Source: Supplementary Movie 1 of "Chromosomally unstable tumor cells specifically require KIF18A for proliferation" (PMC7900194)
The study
The authors use siRNA to deplete kinesin motor proteins, mainly KIF18A, which limits microtubule growth in the mitotic spindle. They compare human tumour cell lines that often gain or lose chromosomes with near-diploid lines, measuring proliferation, mitotic timing and spindle organisation.

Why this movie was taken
It is the control for live imaging of spindle poles. It shows a live MDA-MB-231 cell (chromosomally unstable human triple-negative breast cancer line) treated with control siRNA about 24 h before imaging; no kinesin is targeted. Microtubules are labelled with the dye siR-tubulin, shown in greyscale (brighter means more labelled tubulin). DNA and centrosomes are not labelled. Single panel, 40x objective, 37 °C. One image every 2 min, 71 frames, so about 140 min if no frames were dropped; played at 7 frames per second. No clock or scale bar is visible in the first and last frames. Out-of-focus neighbouring cells appear near the edges.

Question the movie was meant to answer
In a control cell, how many spindle poles are visible during mitosis, does that number change over time, and what does the cell do?

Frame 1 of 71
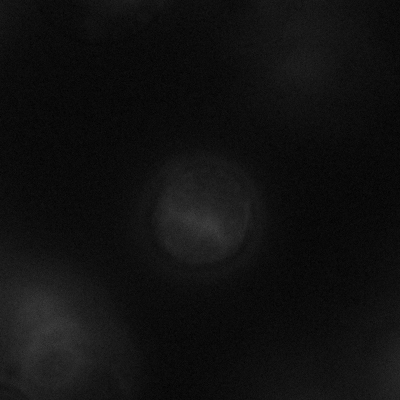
This breast cancer cell is either entering mitosis or already in it, and it must build a spindle that shares its duplicated chromosomes between two daughters. Tubulin polymerises into microtubules, mostly nucleated at centrosomes and around chromosomes. Motors such as kinesin-5 push the poles apart, while dynein and kinesin-14 focus microtubule ends into poles. KIF18A, intact here, is known to walk to plus ends at kinetochores and restrain their growth, damping chromosome movements so that they align. The spindle checkpoint delays anaphase until kinetochores are attached. Chromosomally unstable lines such as MDA-MB-231 are thought to have unusually dynamic spindle microtubules, so poles may be under abnormal force; this control asks whether pole number holds steady when no kinesin is removed.

The cell has already rounded up, as cells do when cortical tension rises at mitotic entry, and its outline is nearly circular. Its siR-tubulin signal is weak and mostly diffuse, with a broader, brighter band running obliquely across the cell below its centre. That band is probably a forming spindle or a side view of one slightly out of focus, but microtubules lying over an intact nucleus would look similar. I cannot resolve two focused poles yet, and without a DNA label the exact stage remains open.

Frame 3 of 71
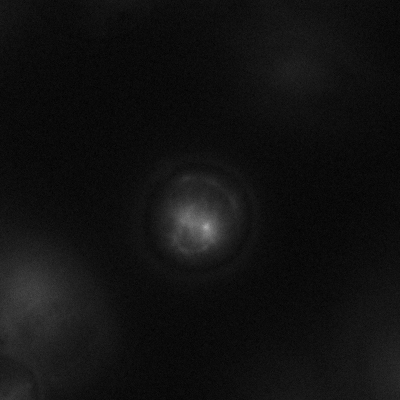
The cell is gathering its tubulin into a compact array, as expected when a spindle starts to assemble in early mitosis. First the oblique band strengthens and shows two brighter patches along its length. By the next image, siR-tubulin is concentrated in a bright central mass with one sharp focus, a broader patch nearby, and a curved rim around a darker area.

The sharp focus is probably a centrosome nucleating many microtubules, and the patch may be its partner, giving two candidate poles that lie close together. The darker area could be chromosomes or a remnant of nuclear space that microtubules are surrounding. One possible trigger is nuclear envelope breakdown, which lets microtubules and free tubulin reach the chromosomes, but with DNA unlabelled I cannot confirm it. A focus change also contributes, since the cell's rings and its neighbours' blur shift too, so neither the brightening nor the apparently smaller cell outline can be taken wholly as biology. Pole number remains unsettled.

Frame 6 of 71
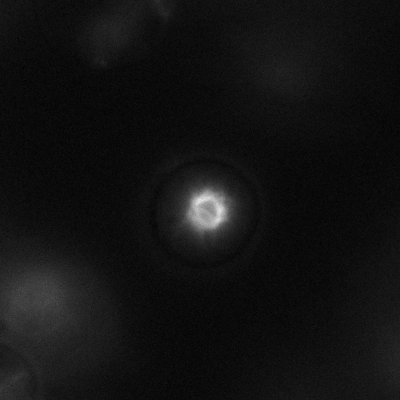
Within about 6 min, the cell has organised its microtubules into a compact, bright ring around a dimmer core, consistent with rapid spindle assembly in prometaphase. The largest step comes first, as the loose mass becomes a mesh of short bundles around a small hollow. The mesh then tightens and brightens, with short fibres radiating from its outer edge. Nucleation near chromosomes, branching by augmin and motor-driven bundling probably contribute, although better focus may exaggerate the gain in siR-tubulin signal.

The ring most likely is a spindle seen nearly end-on, with kinetochore fibres arranged around its axis and the poles stacked in depth. Microtubules caging a central chromosome mass could look similar, and so could a monopolar array. The sharp focus persists briefly at the ring's edge, then becomes indistinguishable from it, so my two candidate poles are weaker now. Losing that spot doesn't show that a pole was lost, and pole number can't be counted from this view.

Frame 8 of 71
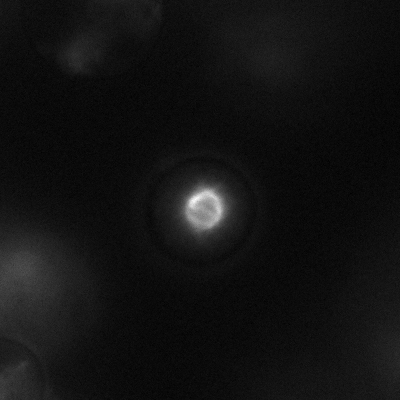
The cell keeps its microtubules in the same compact cage and mainly remodels it over these 4 min, so the fast assembly step has given way to slower rearrangement. The ring widens slightly and becomes smoother, while the short fibres around its outside become less distinct. Faint strands cross the dimmer core, and siR-tubulin is strongest along one arc of the rim.

Probably, microtubules are still turning over and being gathered into bundles by crosslinkers and motors as kinetochores capture them, which would even out the rim. A small change in focal depth or spindle tilt could also smooth it and hide astral fibres, so I can't claim that those fibres shortened. The ring's persistence makes a passing focus effect unlikely as its sole cause. It still fits an end-on spindle or microtubules surrounding chromosomes. No bright central focus appears, which weakens the monopolar reading in this plane, though a pole above or below it would be missed. The bright arc is too extended to count as a pole.

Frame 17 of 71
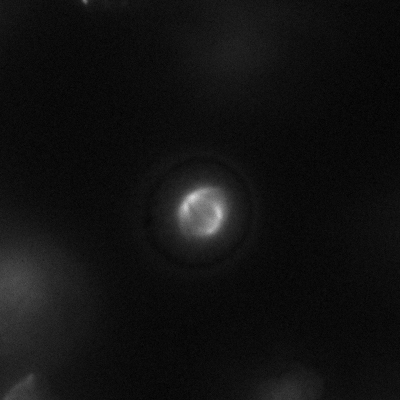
The cell spends these roughly 18 min holding and reshaping its microtubule cage rather than dividing, as expected if it is still in prometaphase, capturing and aligning chromosomes while the spindle checkpoint delays anaphase. It stays round. The cage first becomes slightly oval and its core fills with siR-tubulin, then it gradually widens by about a fifth, ending rounder, with a dimmer core and an uneven rim brightest along two roughly opposite arcs.

Microtubule growth and sliding by motors such as kinesin-5 could be enlarging the cage, while cortical dynein pulling on astral microtubules could be tilting it. A spindle tilting away from end-on would also look oval and change its core brightness, so I can't separate real growth from reorientation. The arcs are probably bundled fibres on either side of the chromosomes; neither narrows to a focus, so I wouldn't call them poles. Pole number remains uncounted, and nothing yet shows extra poles forming.

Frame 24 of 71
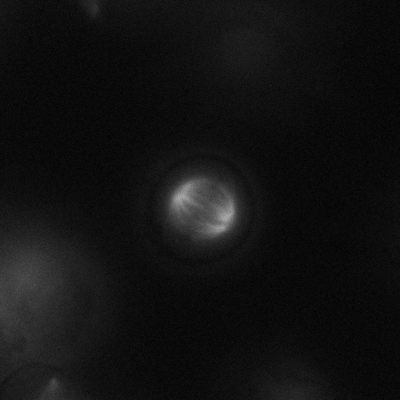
The cell now shows a bipolar spindle, with microtubule bundles running between two opposite ends and drawing together towards each. The two bright arcs persist at first, then within about 4 min the ring gives way to a barrel crossed by fibres. Over the next 6 min the bundles become clearer. The arcs move apart steadily throughout, and the structure ends nearly half again as long along this axis as at the start while hardly changing in width.

Kinesin-5 sliding antiparallel microtubules apart probably contributes, with dynein and NuMA gathering minus ends. However, a spindle tilting into the image plane would also lengthen and reveal its fibres, and would keep its width, so the two can't be separated here. My earlier note was probably wrong to discount the arcs as poles, since they lie where the two ends have emerged.

The count is now two polar regions, both broad. One end has two adjacent bright patches, which could be fibre bundles or an imperfectly focused pole; I wouldn't call it a third pole yet. The dimmer middle probably holds chromosomes, but their alignment is unseen, and the halves haven't separated, so nothing indicates anaphase.

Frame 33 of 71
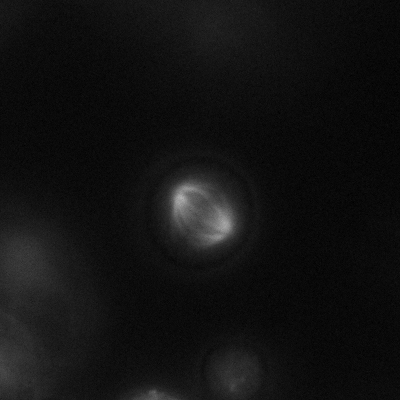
The cell keeps its bipolar spindle over these 18 min and sharpens it, consistent with late prometaphase or metaphase. The spindle gains roughly another tenth in length by about 60 min and then levels off, so elongation has slowed as outward and inward forces approach balance, or as any tilting ends. The broad barrel becomes more spindle-shaped, with its fibres curving in towards two opposite ends. The end that carried two adjacent bright patches now converges on one main focus, with a bundle bowing along its side. That supports reading the patches as fibre bundles feeding one pole, so the count stays at two, with no third pole visible in this plane.

Dynein and NuMA are probably gathering minus ends, while crosslinkers bundle kinetochore fibres. In the last 6 min or so the spindle axis also turns modestly, by a little over 10°, which could reflect cortical dynein pulling on astral microtubules; drift of the whole round cell could do the same.

The dim middle persists and the halves stay joined, so anaphase hasn't begun about 64 min into the movie. The checkpoint may still be sensing unattached kinetochores, although siR-tubulin, a taxane-based probe, can itself slow mitosis.

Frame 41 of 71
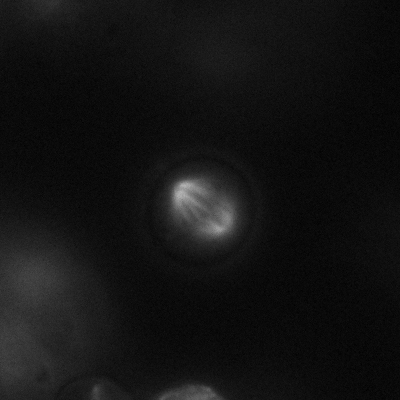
The cell holds its spindle bipolar and at nearly constant length for another 16 min, as expected if outward sliding by motors such as kinesin-5 is balanced by inward forces. The spindle becomes somewhat narrower early on, and by the end several distinct bundles fan from one pole toward the middle. These are probably kinetochore fibres thickening as attachments mature, although a slight roll or focus shift could bring the same bundles into view.

Both poles look well focused about 10 min into the interval; then one broadens into a curved end, brightest on one side. Tilt or loosely gathered minus ends could explain that, and since no separate fibre array converges there, I still count two poles. The axis also rocks back and forth slightly, consistent with uneven cortical dynein pulling or whole-cell movement.

The halves stay joined without sustained elongation, so anaphase still isn't evident at about 80 min. With chromosomes unlabelled, I can't tell whether unaligned chromosomes or siR-tubulin is prolonging the wait.

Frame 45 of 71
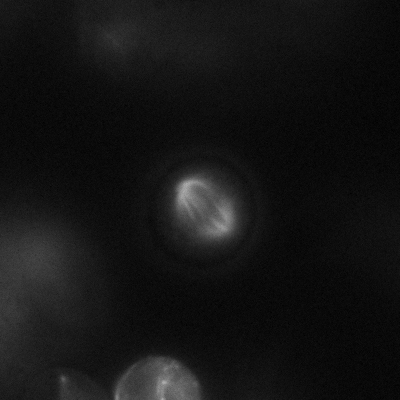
The cell still holds a bipolar spindle of nearly unchanged length, so the balance of forces persists and anaphase isn't evident at about 88 min. What changes over these 8 min is which fibres are visible. The pole that had been fanning out long bundles is sharply focused midway, then ends as a broader curved cap. Meanwhile the opposite pole, which I had described as broadened, shows short bundles converging on it. Because the broad appearance has switched ends, a slight tilt or roll of the spindle is more likely than lasting loss of pole focusing by dynein and NuMA. I still count two poles.

Bundles now reach inward from both ends toward a dimmer middle, as expected for kinetochore fibres ending on chromosomes near the equator, though alignment remains unseen without a DNA label. KIF18A would be damping chromosome oscillations there. The spindle axis turns only slightly, within its earlier rocking.

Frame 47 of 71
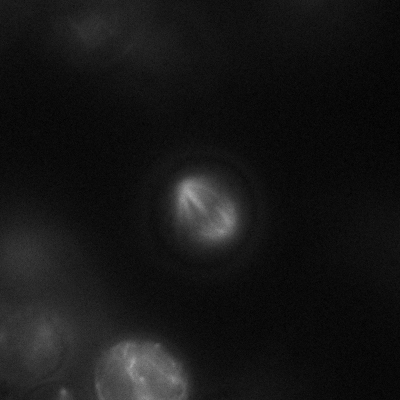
The cell still holds its spindle in a metaphase-like state, and over these 4 min it mainly changes how its fibres appear at one pole. The pole that had just looked like a curved cap draws back to a focus, from which one thick bundle and a fainter one beside it run toward the middle. Such a quick recovery supports the earlier reading that the cap came from tilt or roll rather than failure of dynein and NuMA to hold minus ends together. The thick bundle is probably one or more kinetochore fibres coming into the focal plane, since new assembly isn't needed to explain it.

The opposite pole remains broad, with short bundles pointing inward, and no separate array converges elsewhere, so I still count two poles. The spindle is at most slightly longer, within its earlier variation. Its halves stay joined across the dimmer middle, so anaphase isn't evident at about 92 min.

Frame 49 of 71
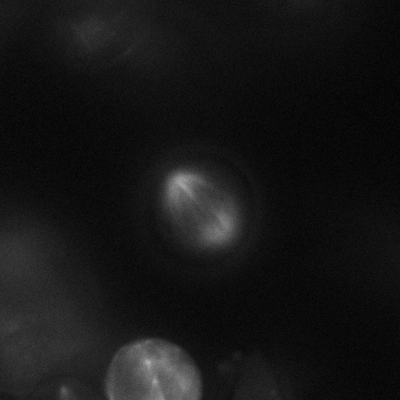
The cell may be starting anaphase at about 96 min, because its spindle begins to lengthen and its two halves pull apart. Over the first 2 min it looks metaphase-like, with long bundles from both poles nearly spanning it. In the next 2 min the spindle becomes roughly a sixth longer, mostly by one pole moving outward. siR-tubulin now concentrates toward the two ends, leaving a wider, dimmer middle crossed by a faint thin strand.

If this is anaphase, the checkpoint has been satisfied, APC/C has triggered separase to cut cohesin, and kinetochore fibres are shortening as sister chromatids move poleward. Antiparallel sliding and cortical dynein would drive the elongation, and the strand could be an interpolar bundle. However, some tilt into the image plane could also lengthen the spindle, and unlabelled chromatids can't be seen separating, so continued elongation is needed to confirm it. I still count two poles, one focused and one broad.

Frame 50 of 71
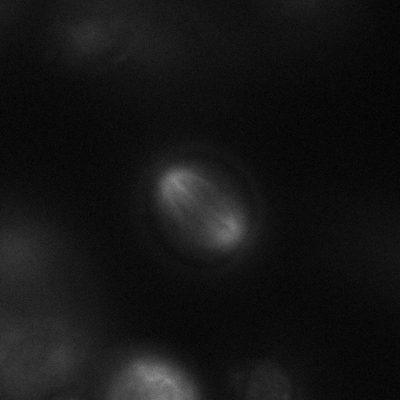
The cell is probably in anaphase now, at about 98 min, because its spindle keeps lengthening, by roughly another sixth in 2 min, and both ends move outward this time. That second step in the same direction goes beyond the earlier rocking at constant length and strengthens the tentative anaphase call. The cell itself also stretches from round to slightly oval along the spindle axis, as cells do in anaphase, which tilt of a spindle inside a round cell wouldn't explain.

siR-tubulin remains concentrated at the two ends, with short fibres gathering at each, while only faint strands span the middle. The end fibres are probably kinetochore fibres shortening as chromatids move poleward. The strands are probably interpolar microtubules, whose sliding by motors such as kinesin-5, together with cortical dynein pulling, would push and pull the poles apart.

The spindle looks dimmer, but its summed signal hasn't fallen; it is spread over a longer, slightly defocused spindle, so this isn't evidence of microtubule loss. Tilt could still add some apparent length, and chromatid separation stays unseen. The formerly broad pole now looks more focused, so I still count two poles. No cleavage furrow is visible yet.

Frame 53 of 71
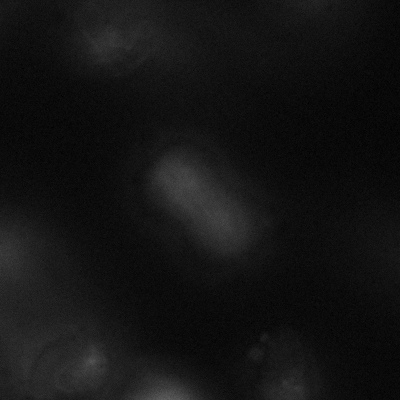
The cell probably continues through anaphase into late anaphase by about 104 min, as its microtubule array keeps elongating along the same axis. The ends move further apart over these 6 min, by roughly a sixth, supporting the anaphase call, although blur widens the outline and makes the added length uncertain.

siR-tubulin becomes more even from end to end, so the middle is no longer clearly dimmer than the ends. That would fit interpolar microtubules being bundled into a central spindle by PRC1 and KIF4A while kinetochore fibres shorten, but the same blur could flatten the contrast. The array has nearly straight sides, with at most a hint of narrowing midway, so I can't call furrowing by RhoA-driven actomyosin yet.

Most of the dimming is probably defocus, because some neighbours sharpen as this cell blurs. However, the cell's summed signal also falls by about a sixth, more than simple spreading of light should give, so some spindle disassembly or release of bound dye may contribute. The array still has two ends, but its pole foci are now unresolved; no third end appears.

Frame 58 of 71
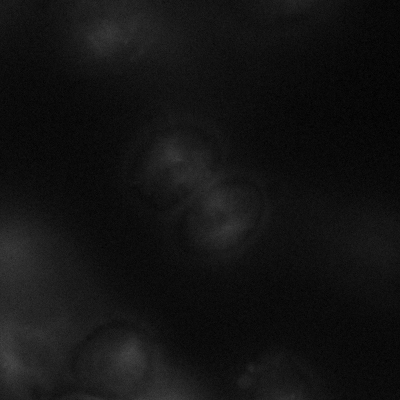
The cell is now dividing in two, so cytokinesis is under way by about 114 min, confirming anaphase. A waist becomes clear in the first 2 min and deepens over the next 2, while siR-tubulin is strongest along the axis through it, as expected if the furrow is gathering interpolar microtubules into a central spindle. Over the next 6 min two rounded lobes emerge with notches on both sides, still joined by a dim bridge.

Centralspindlin on midzone microtubules probably activates RhoA through ECT2, and the resulting actomyosin ring pulls the membrane inward. In each daughter, siR-tubulin marks a patch on the far side and another beside the bridge, with a dimmer area between that is probably the segregated chromatin. The far patches are probably the two old spindle poles, one per daughter, though one is a broad streak. No third daughter or extra pole is evident. I can't see a compact midbody or abscission yet.

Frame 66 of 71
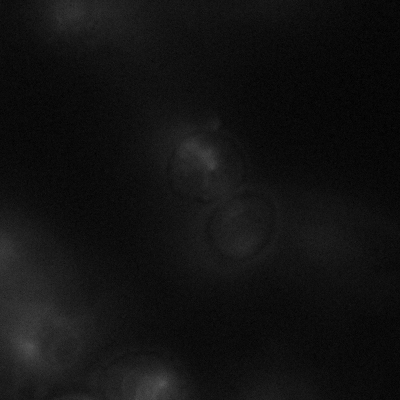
The cell has nearly finished splitting by about 130 min, leaving two rounded daughters that touch at a narrow contact, so control mitosis has ended in a two-way division. The furrow deepens quickly over the first 4 to 6 min, then the daughters change little in shape and don't yet spread. In the last 8 min or so the pair starts to pivot, by roughly 20°, with its centres a constant distance apart. A small bulge that appears on one daughter's far side at about 118 min then waxes and wanes may be polar blebbing that relieves cortical pressure.

Within that daughter, the far patch sharpens over about 6 min into one focus with radiating fibres, ending slightly nearer the cell centre. It is probably the centrosome inherited from one spindle pole, now nucleating an interphase-like array, although focus contributes to the sharpening. By the end a thick streak runs from it toward the far side and a thinner strand toward the contact, between dim areas that may be reforming nuclei.

The sister keeps its far streak and the patch beside the contact for the first 4 min, then both fade to nearly diffuse signal, probably as it leaves the focal plane, so its pole can't be followed. I see no extra pole or third daughter, and neither a compact midbody nor abscission is resolved.

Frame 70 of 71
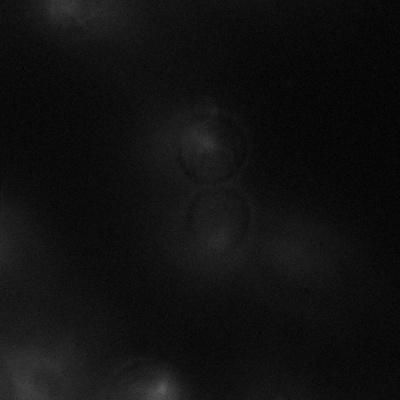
The two daughters stay round and touching over these 8 min, so by about 138 min they still haven't flattened and spread. The pair goes on pivoting, by roughly another 25°, while its centres stay about the same distance apart. That suggests they remain held together, probably by adhesion or an intercellular bridge, as cortical forces or weak attachment to the dish let them swing. I can't resolve a midbody or tell whether abscission has occurred.

The bulge on one daughter is small at first, swells at about 134 to 136 min, then shrinks again but is still faintly present. In other cells a single bleb retracts over about 1 to 2 min [PMC4632591], so repeated blebbing at one site or a more stable protrusion fits better than one bleb. That daughter's siR-tubulin focus blurs, probably from focal drift, while its sister shows a faint patch on its far side, possibly its own microtubule-organising centre.

Overall, this control cell held two visible spindle poles once they could be resolved, entered anaphase around 96 min and divided in two. I saw no clear third pole, though out-of-plane poles and chromosome segregation errors would have been missed.

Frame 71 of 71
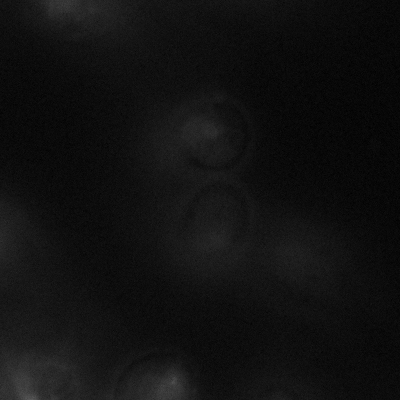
The two daughters remain separate, rounded cells at about 140 min and may have moved slightly apart in this last 2 min step. One shifts away while its sister stays nearly in place, so the dim gap between their outlines widens by roughly a seventh of a cell diameter. Early cortical movement or re-adhesion to the dish could begin to pull daughters apart like this, but one step coinciding with a focus change can't establish it. The sister's outline narrows toward the contact, perhaps because a bridge still holds it; no midbody is resolved, so abscission remains open.

Both siR-tubulin patches become broader and fainter. Focal drift explains that better than microtubule loss, and it leaves the sister's possible organising centre unconfirmed. Neither daughter has visibly spread, so any interphase array is still developing or out of focus. Nothing here changes the overall reading of two visible spindle poles and a two-way division.

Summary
A dividing cell builds a bipolar spindle by balancing forces. Kinesin-5 is known to push poles apart, dynein and NuMA focus minus ends, and KIF18A restrains plus-end growth at kinetochores. The checkpoint holds anaphase until kinetochores attach.

This rounded control cell began with weak, diffuse siR-tubulin and an oblique band. By about 10 min it had gathered microtubules into a compact cage, which persisted with two brighter opposite arcs at 32 min. By about 40 to 46 min a bipolar spindle was evident, through pole separation, tilting into view, or both. Its fibres then converged better on two ends. It stopped lengthening at about 60 min and stayed nearly constant until about 94 min, suggesting balanced forces.

Probable anaphase began around 96 min, when the spindle lengthened by about a sixth in each of two successive 2 min steps, its middle dimmed and the cell became oval. A waist was clear by about 106 min, and two furrowed lobes by 114 min. Two rounded daughters were nearly separated by 130 min and still hadn't spread at 140 min. Chromosome alignment and segregation, motor activity and abscission weren't visible.

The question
The movie answers partly, and most clearly for the middle of mitosis. I saw two polar regions from about frame 21 and two spindle poles through frame 50 (40–98 min), with no clear third pole. Focus at either end varied, but the count didn't. Frame 45 shows both ends with bundles converging toward a dimmer middle. In this study's KIF18A-depleted cells, by comparison, extra poles show as separate compact foci with their own fibres; nothing like that appears here. Before about frame 21 the poles couldn't be counted: frame 17 shows a cage with two bright arcs. By frame 53 pole foci were blurred, although the elongated array had two ends. The cell then divided into two (frames 58–71). Poles above or below focus could be missed, centrosomes are unlabelled, and one cell cannot establish how controls usually behave.

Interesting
First, the cage lasted nearly 30 min before a bipolar spindle was recognisable, and its arcs lay where the poles emerged. The structure then lengthened by nearly half in 14 min without changing much in width. The poles may have separated late, or a bipolar spindle may have tilted into view. I favour some tilt, with low confidence. Three-dimensional imaging with centrosome and DNA labels would separate these.

Second, roughly 85 min passed between cage assembly and probable anaphase. Control HeLa cells in another study took about 34 min from chromosome condensation to anaphase [PMC13104951], though the line, dye and imaging differ. The delay is fairly certain if frame timing holds, but its cause isn't. Slow attachment could keep the checkpoint active, siR-tubulin could slow mitosis, or light could, since strong illumination prolongs mitosis in human cells [PMC10620154]. Dye and light titration, plus MAD2 or cyclin B1 reporters, would test this.

Third, the daughters stayed round and pivoted by about 45° around 122–138 min, with nearly constant centre spacing. An intercellular bridge and weak adhesion could explain this; I am moderately sure of the pivot, less so of its cause. Membrane, midbody and adhesion labels, with bridge cutting by laser, would test it.

